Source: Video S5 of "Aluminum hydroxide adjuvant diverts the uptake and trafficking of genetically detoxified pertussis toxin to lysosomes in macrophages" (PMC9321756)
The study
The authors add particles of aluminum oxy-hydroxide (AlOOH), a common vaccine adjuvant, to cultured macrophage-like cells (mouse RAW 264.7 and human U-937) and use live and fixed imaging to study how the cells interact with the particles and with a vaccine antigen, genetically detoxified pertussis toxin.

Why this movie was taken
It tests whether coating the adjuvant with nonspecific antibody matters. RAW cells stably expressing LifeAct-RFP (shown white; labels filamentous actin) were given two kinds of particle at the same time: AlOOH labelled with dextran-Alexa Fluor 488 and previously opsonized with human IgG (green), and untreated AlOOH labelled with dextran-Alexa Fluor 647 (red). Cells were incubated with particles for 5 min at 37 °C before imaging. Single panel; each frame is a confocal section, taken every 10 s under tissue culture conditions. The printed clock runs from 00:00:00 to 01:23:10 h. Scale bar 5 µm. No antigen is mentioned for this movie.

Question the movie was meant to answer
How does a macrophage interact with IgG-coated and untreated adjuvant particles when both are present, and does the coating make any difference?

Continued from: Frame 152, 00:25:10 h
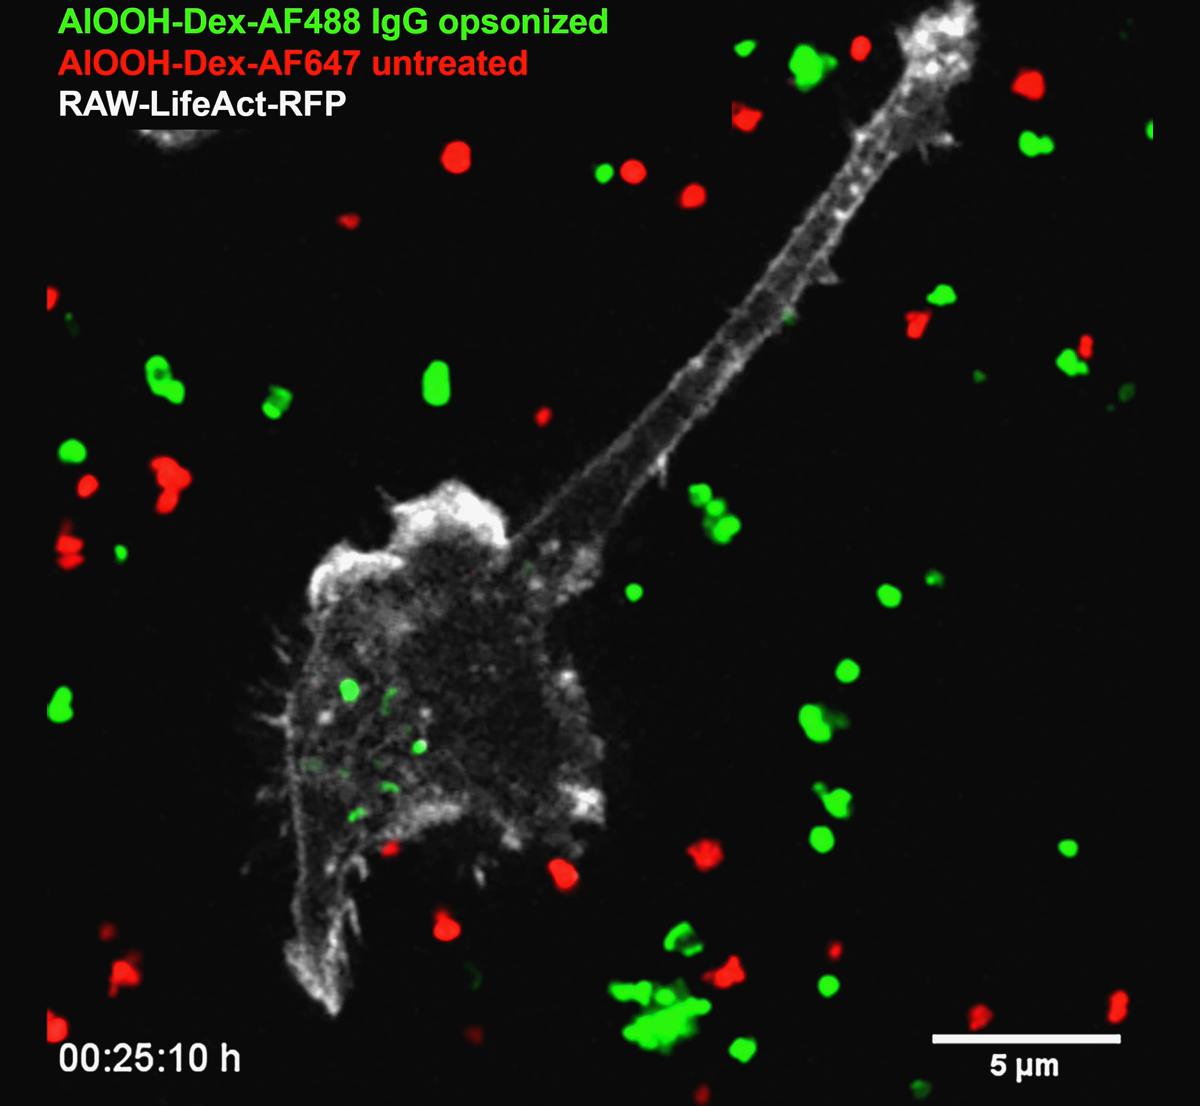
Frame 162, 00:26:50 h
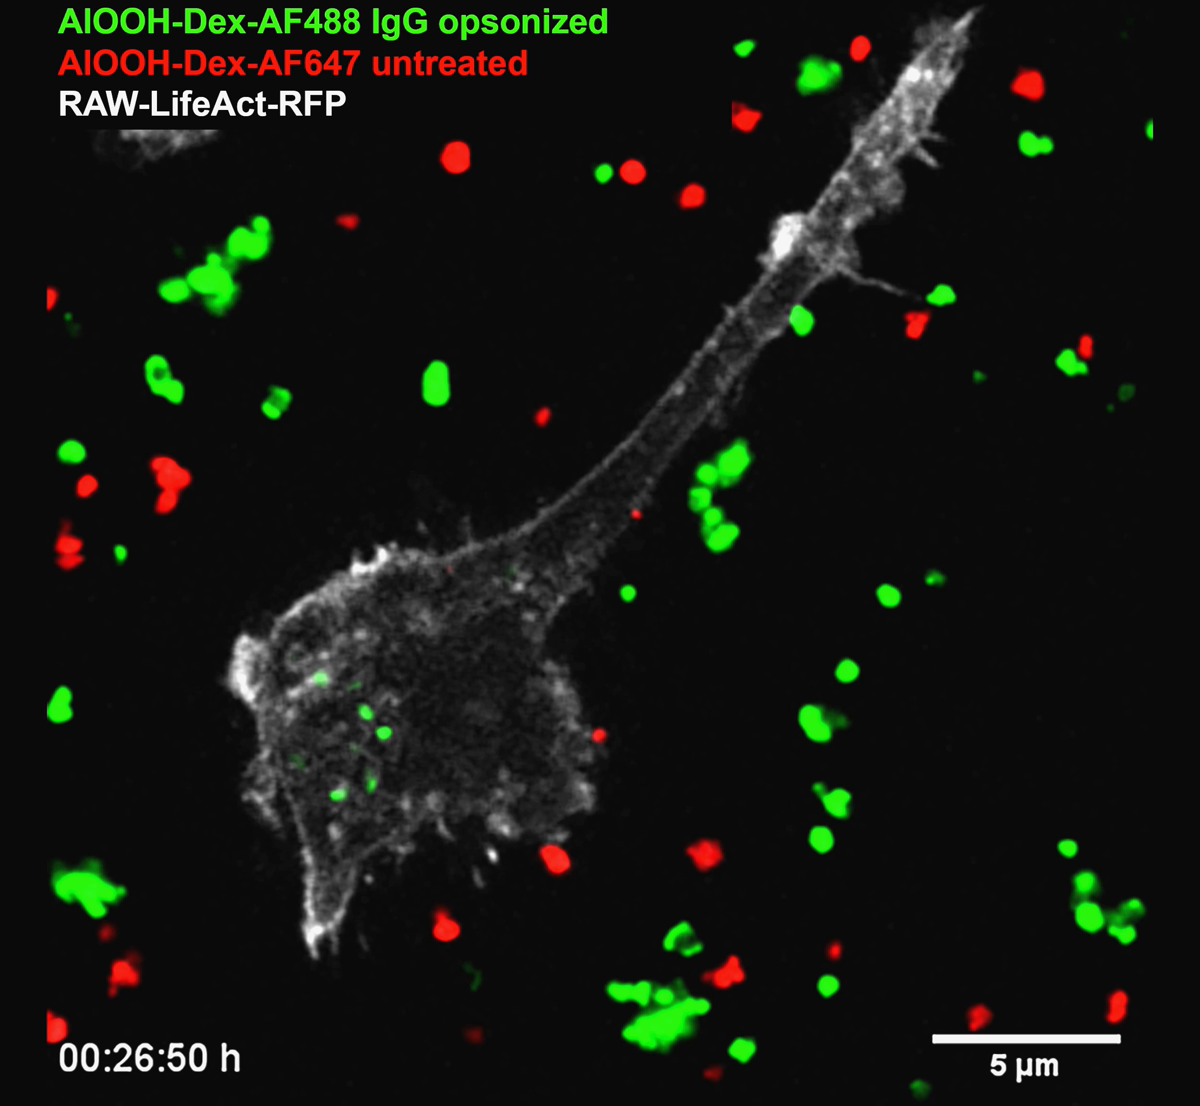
The macrophage swings its protrusion from the upper flank to the corner facing away from the process. The two-lobed ruffle is largely gone by 26:00, while LifeAct-rich actin gathers at the corner, spreads there at 26:20 and then narrows to a side ruffle. The body edge beside it advances nearly 1 µm as the foot retracts about 1.5 µm, probably through actomyosin contraction. The internal opsonized signals shift with the body, so this displacement need not be motor-driven.

Actin at the process tip spreads along its shaft, and a filopodium extends about 2 µm to just short of a stationary opsonized particle, perhaps probing. The process-bound opsonized particle brightens again at the border, so its disappearance by 21:20 was not uptake.

The untreated particle in the notch fades beside a ruffle and vanishes by 26:00. Uptake is possible, but no internal signal follows it. Two small untreated particles appear at the cell border around 26:20, while further opsonized clumps settle nearby.

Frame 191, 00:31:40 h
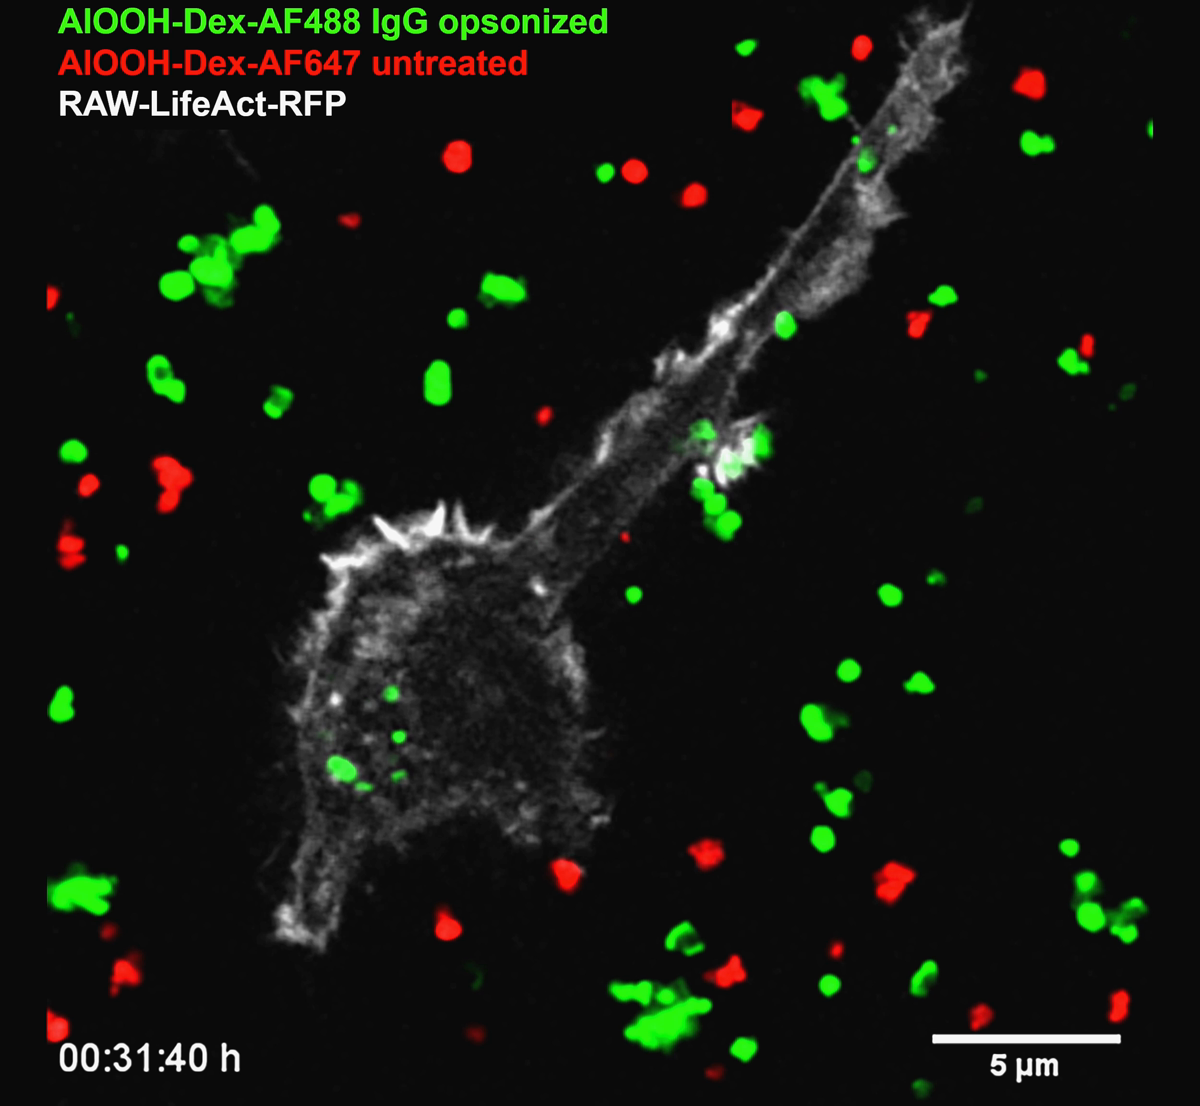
The macrophage attacks an IgG-coated aggregate from the shaft of its long process. A small ruffle reaches the previously untouched chain by 28:30, spiky actin builds on its near end at 29:20, and a dense LifeAct-rich patch covers it by 30:00. By 31:40 the chain has been rearranged: one opsonized signal lies within the shaft, another is held in bright actin and the rest remain outside. The cell probably grips the coated surface through Fcγ receptors and pulls pieces loose, but complete engulfment is not shown.

New opsonized signals appear within the process near its tip at 29:20 and persist, perhaps fresh uptake beside the neighbouring clump. The foot swells by 27:40, then narrows and shortens. A larger opsonized signal appears at its base at 29:20, then nearer the body cluster at 31:40, possibly one phagosome moving inward.

A faint untreated signal returns at the notch border at 27:40 and 29:10, so the particle lost there had probably only left the plane. The small untreated particle on the opposite border dims from 30:30 and is out of the section at 31:40, without moving inward; the larger one stays outside. Actin spikes now radiate from the upper flank toward a newly settled opsonized clump.

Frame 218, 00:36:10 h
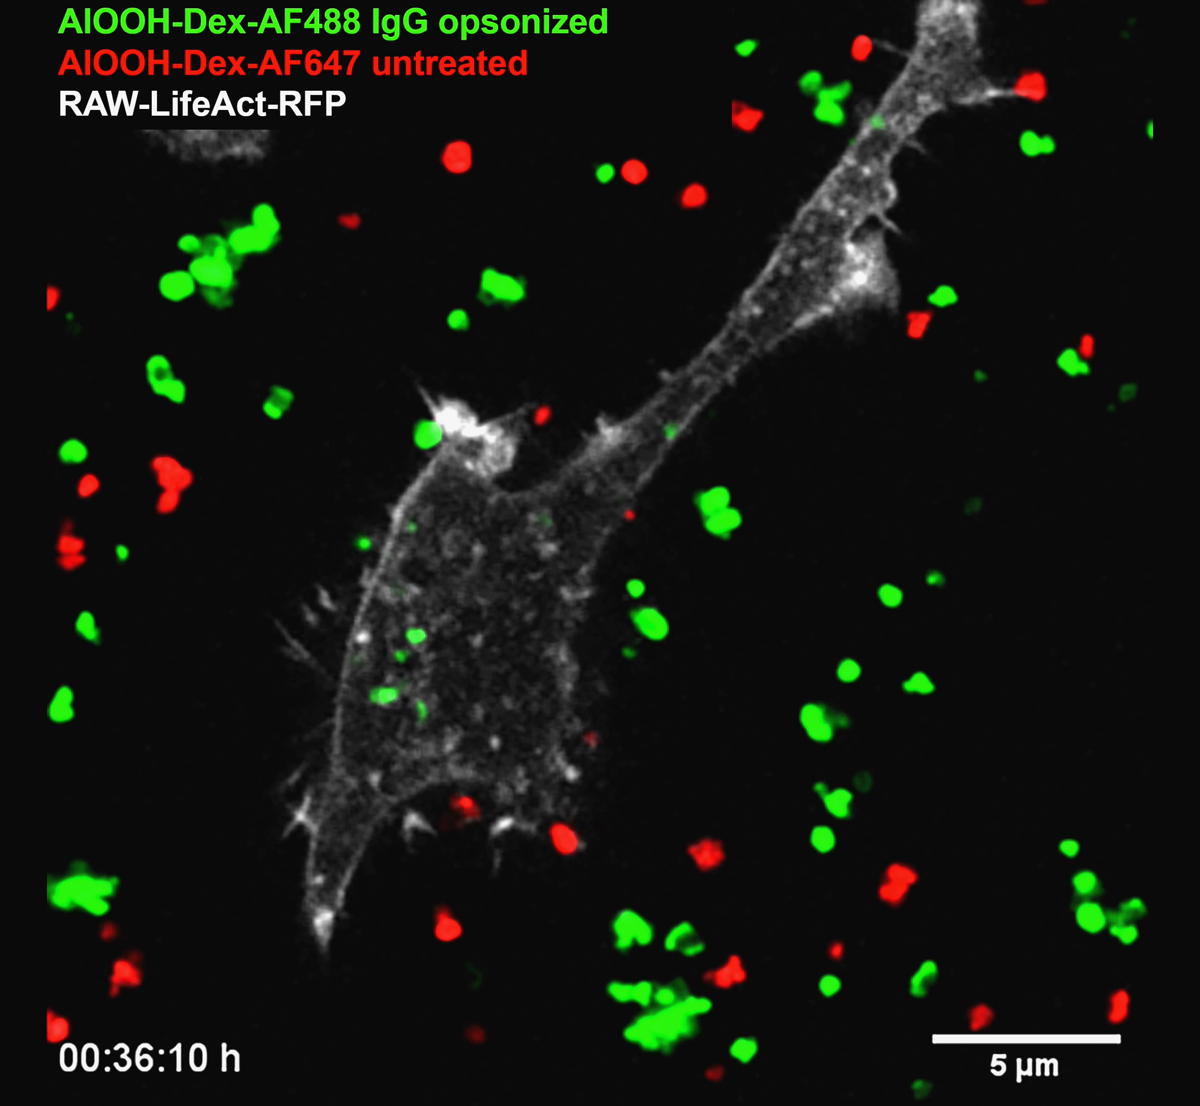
The macrophage advances on opsonized particles from its upper flank, and its grip has visible effects. A dense ruffle overruns the newly settled clump by 32:50; a smaller opsonized signal emerges ahead of the front at 33:00 and is overrun again by 33:40. A small signal outside the flank and faint ones inside from 34:30 suggest breakup with partial uptake, although some may have left the plane. The ruffle next reaches the elongated opsonized particle, packs actin against it at 34:40 and, as the lobe narrows, draws it about 1.4 µm toward the cell, probably by Fcγ receptor attachment and actin-coupled retraction.

On the process, the opsonized signal pulled into the shaft breaks into smaller, dimmer ones between 31:50 and 33:20, while a neighbouring piece is capped by actin that disperses after 34:40 and leaves it at the border; the rest stays outside, so capture is incomplete. The shaft swells around the process-bound particle at 32:10, and its signal shrinks away by 32:50 without returning: probable delayed uptake, unproven in one section.

Untreated particles also adhere: one moves nearly 1 µm with the lower border, and a process-tip projection touches another, but neither visibly enters. The body shifts toward the upper front, carrying its opsonized cargo and leaving probable retraction fibres.

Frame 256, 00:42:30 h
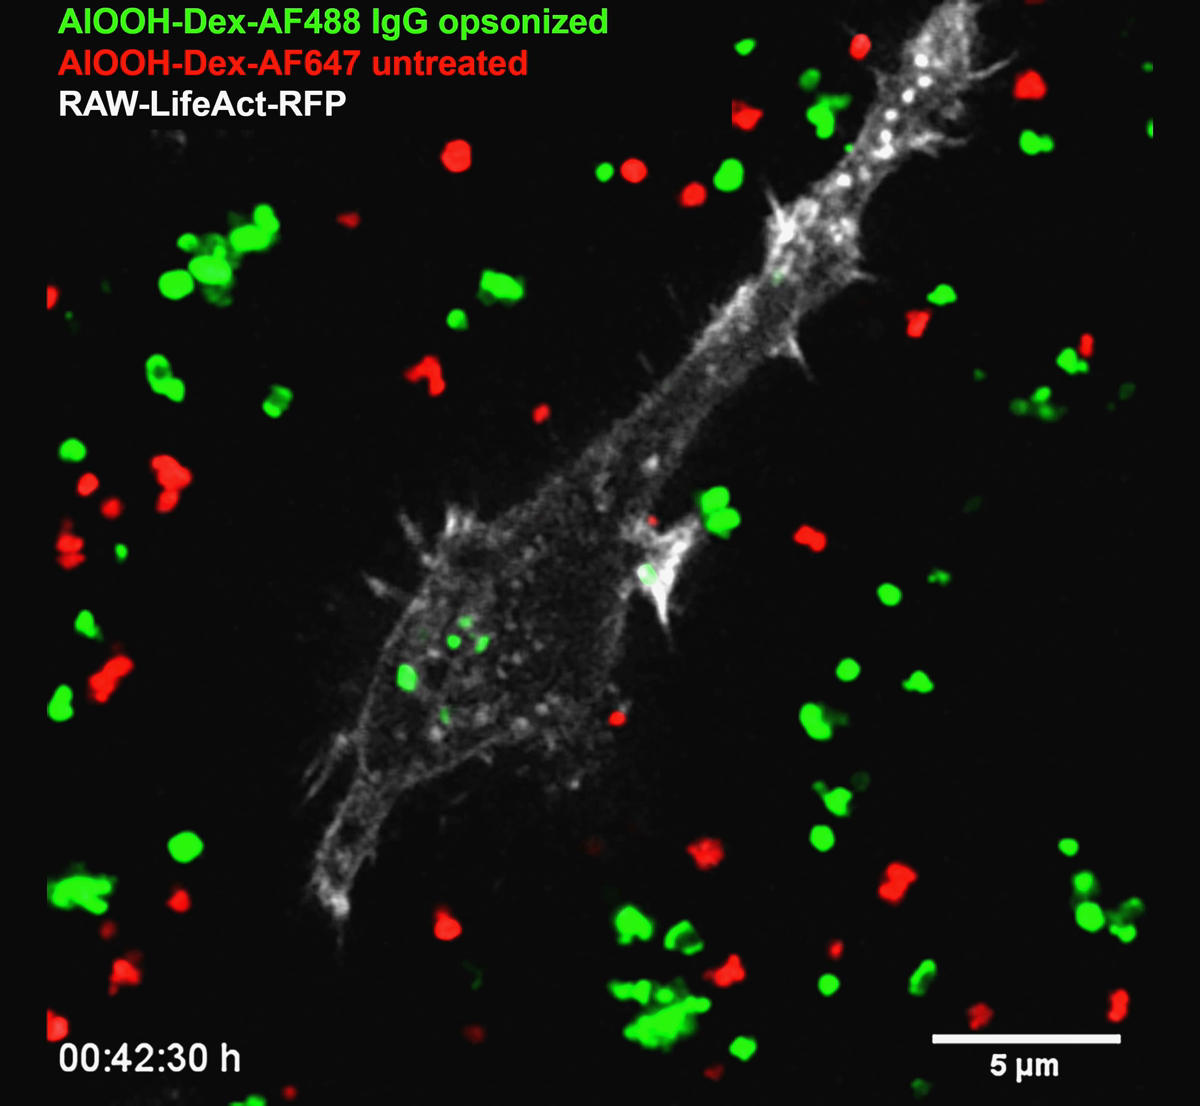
The macrophage brings several IgG-coated particles inward. At the upper corner it retracts the lobe with its captured opsonized particle. By 38:20 an opsonized particle rests on a LifeAct-rich patch at the body border; by 39:20 it is gone, with no clear addition to the internal cluster, so uptake is likely but unproven.

On the opposite flank, two opsonized particles are rearranged by 37:10 and the larger vanishes by 38:20. A detached-looking ruffle then thickens around the smaller one, and by 42:30 dense actin surrounds it and reaches a larger aggregate, probably Fcγ receptor-driven cup assembly.

In the process, opsonized signals appear by 38:20 beside the attacked chain; one moves about 1 µm bodyward by 40:20, probably phagosome transport. Bright actin puncta near the tip could be podosomes or actin-coated vesicles.

The foot ruffles by 38:20, then narrows. As the body withdraws, it leaves an untreated particle behind; others stay at the border, and the process tip releases its untreated contact.

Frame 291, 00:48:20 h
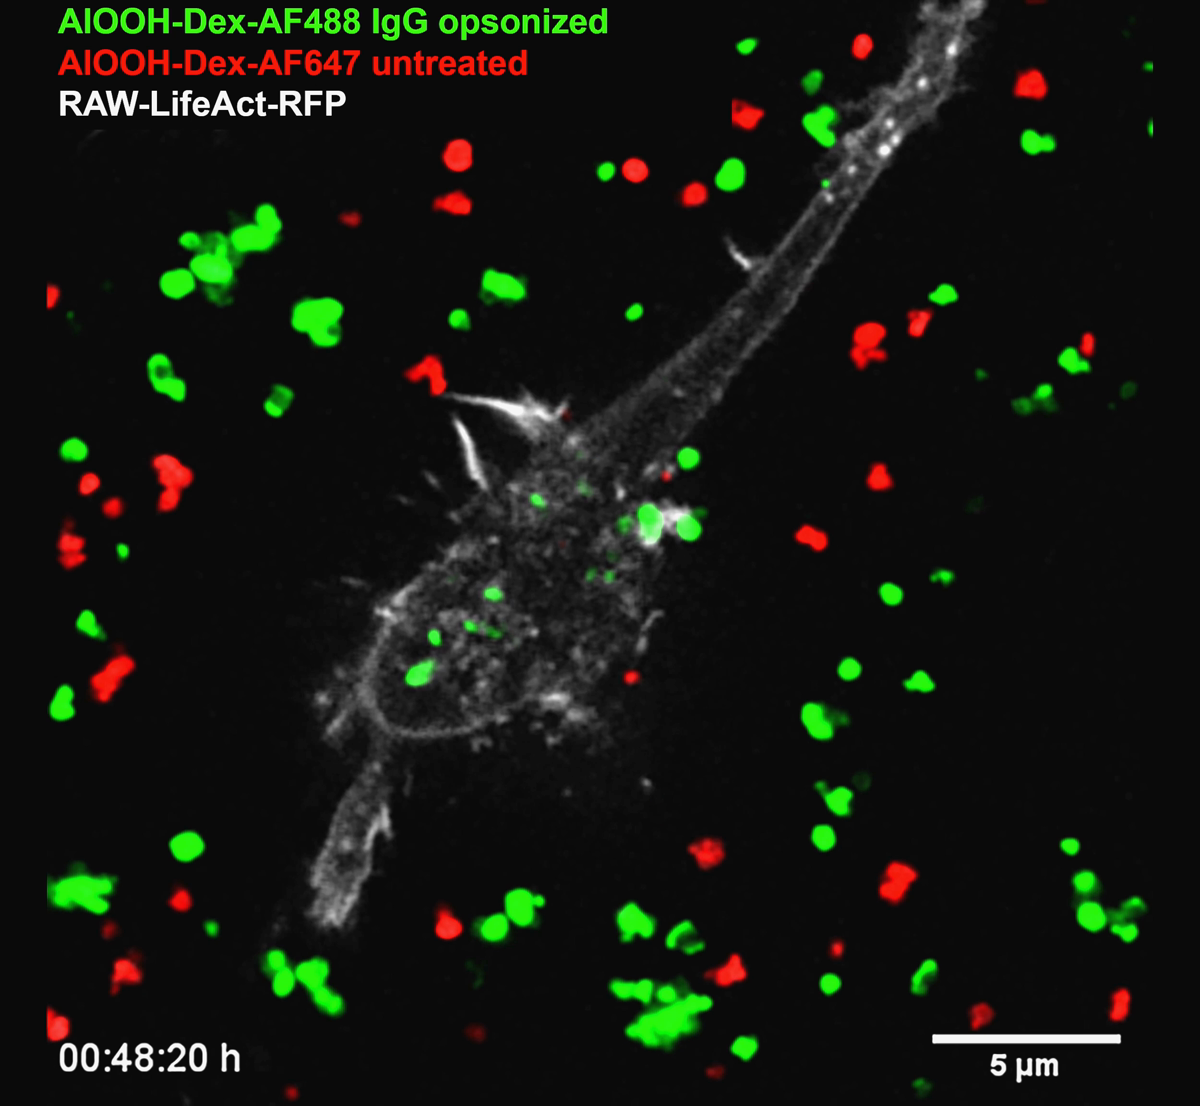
The macrophage takes hold of the IgG-coated aggregate on its flank and starts to pull it apart. By 43:30 the smaller particle that actin surrounded sits just inside the border, now without its coat. Signals there later lie deeper and as a pair, consistent with uptake, perhaps with fragmentation. The ruffle wraps the aggregate, which leaves the section at 44:30 and returns closer to the cell. LifeAct-rich actin cups its near end at 46:20 to 47:20, and by 48:20 one piece has moved about 1.8 µm inward, with actin between it and a piece still outside. Fcγ receptor-driven cup assembly and contraction probably pull it in; closure is not shown.

An untreated particle also meets actin: a large upper-flank ruffle reaches it at 44:30, and by 46:20 it has dimmed and shifted about 0.5 µm. Uptake or loss from the plane are both possible. Deeper inside, a tiny, dim untreated signal 2 to 3 µm from the edge between 47:20 and 48:20 is probably internal cargo. The ruffles then give way to long spikes extending toward another untreated aggregate.

At the process, actin touches an opsonized clump at 46:20; a small signal then appears at the shaft, possibly a fragment.

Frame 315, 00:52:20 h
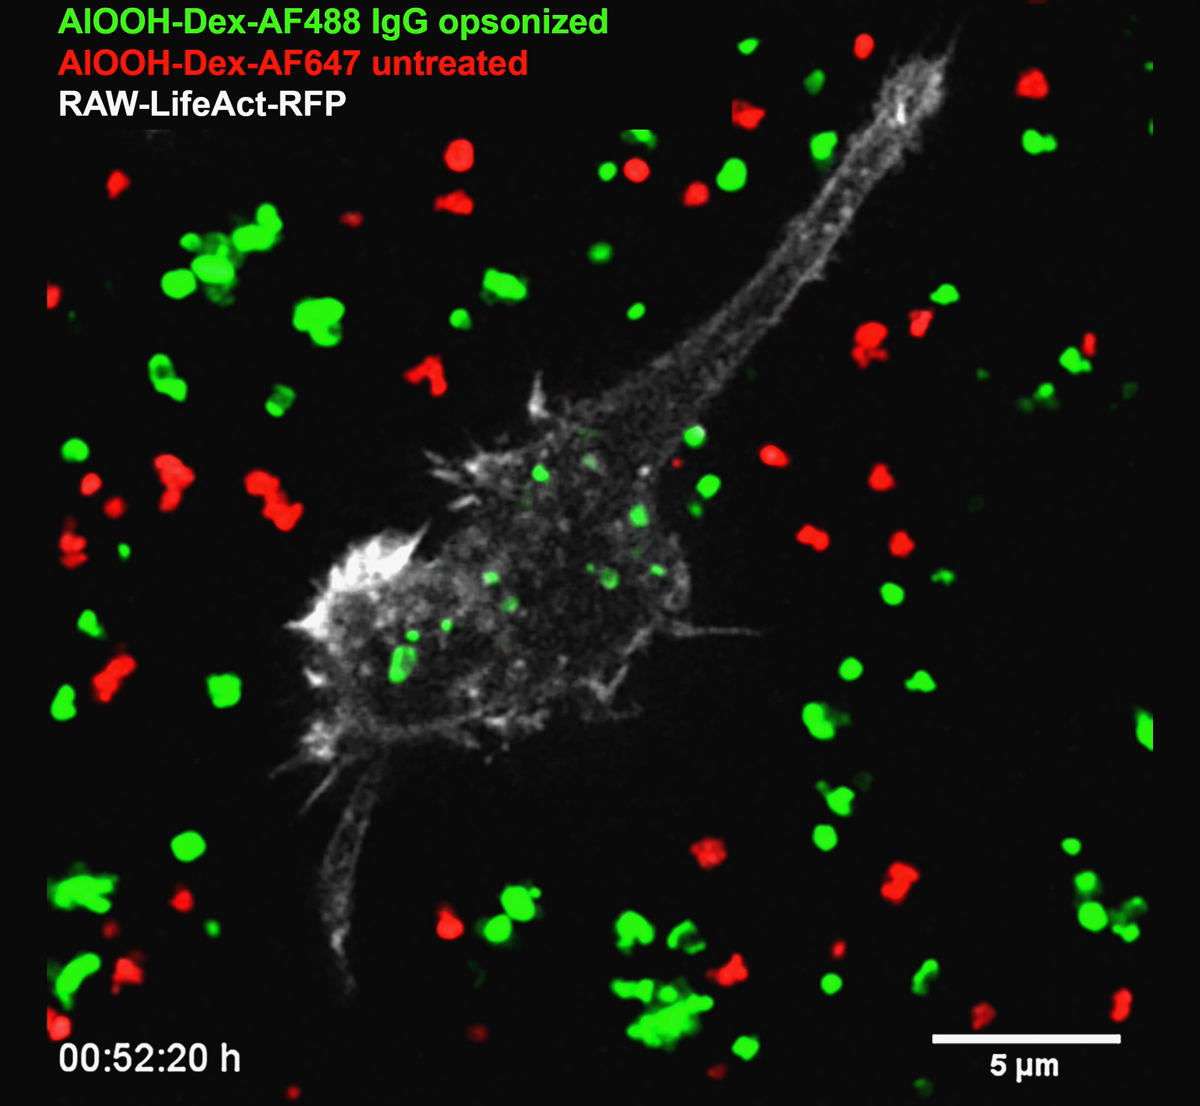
The macrophage appears to finish handling one piece of the IgG-coated aggregate. The LifeAct-rich actin separating the pieces shrinks by 49:00, leaving opsonized signal inside and two particles at the border. By 52:20 an opsonized signal lies inside without an actin coat, as expected when a phagosome closes and sheds its cup, although one section cannot prove closure. Actin returns at the border particles around 50:20 to 51:00 but fades with them still outside: uptake of the aggregate is piecemeal.

Protrusion then swings to the foot-side corner of the upper flank, where a dense ruffle builds from 51:00 and advances about 2 µm, while the process tip retracts and the foot thins. The spikes let go of the untreated aggregate, which has not moved. The untreated particle that dimmed at the upper flank is back at the border beside the spikes from 48:50 to 50:50, so it had been held, not engulfed; it is out of the section again by 51:30. The untreated particle at the lower border fades beside a ruffle and is gone by 52:20, with no clear internal counterpart.

The opsonized clump at the foot tip vanishes by 49:00. With no signal appearing in the foot, displacement is likelier than uptake.

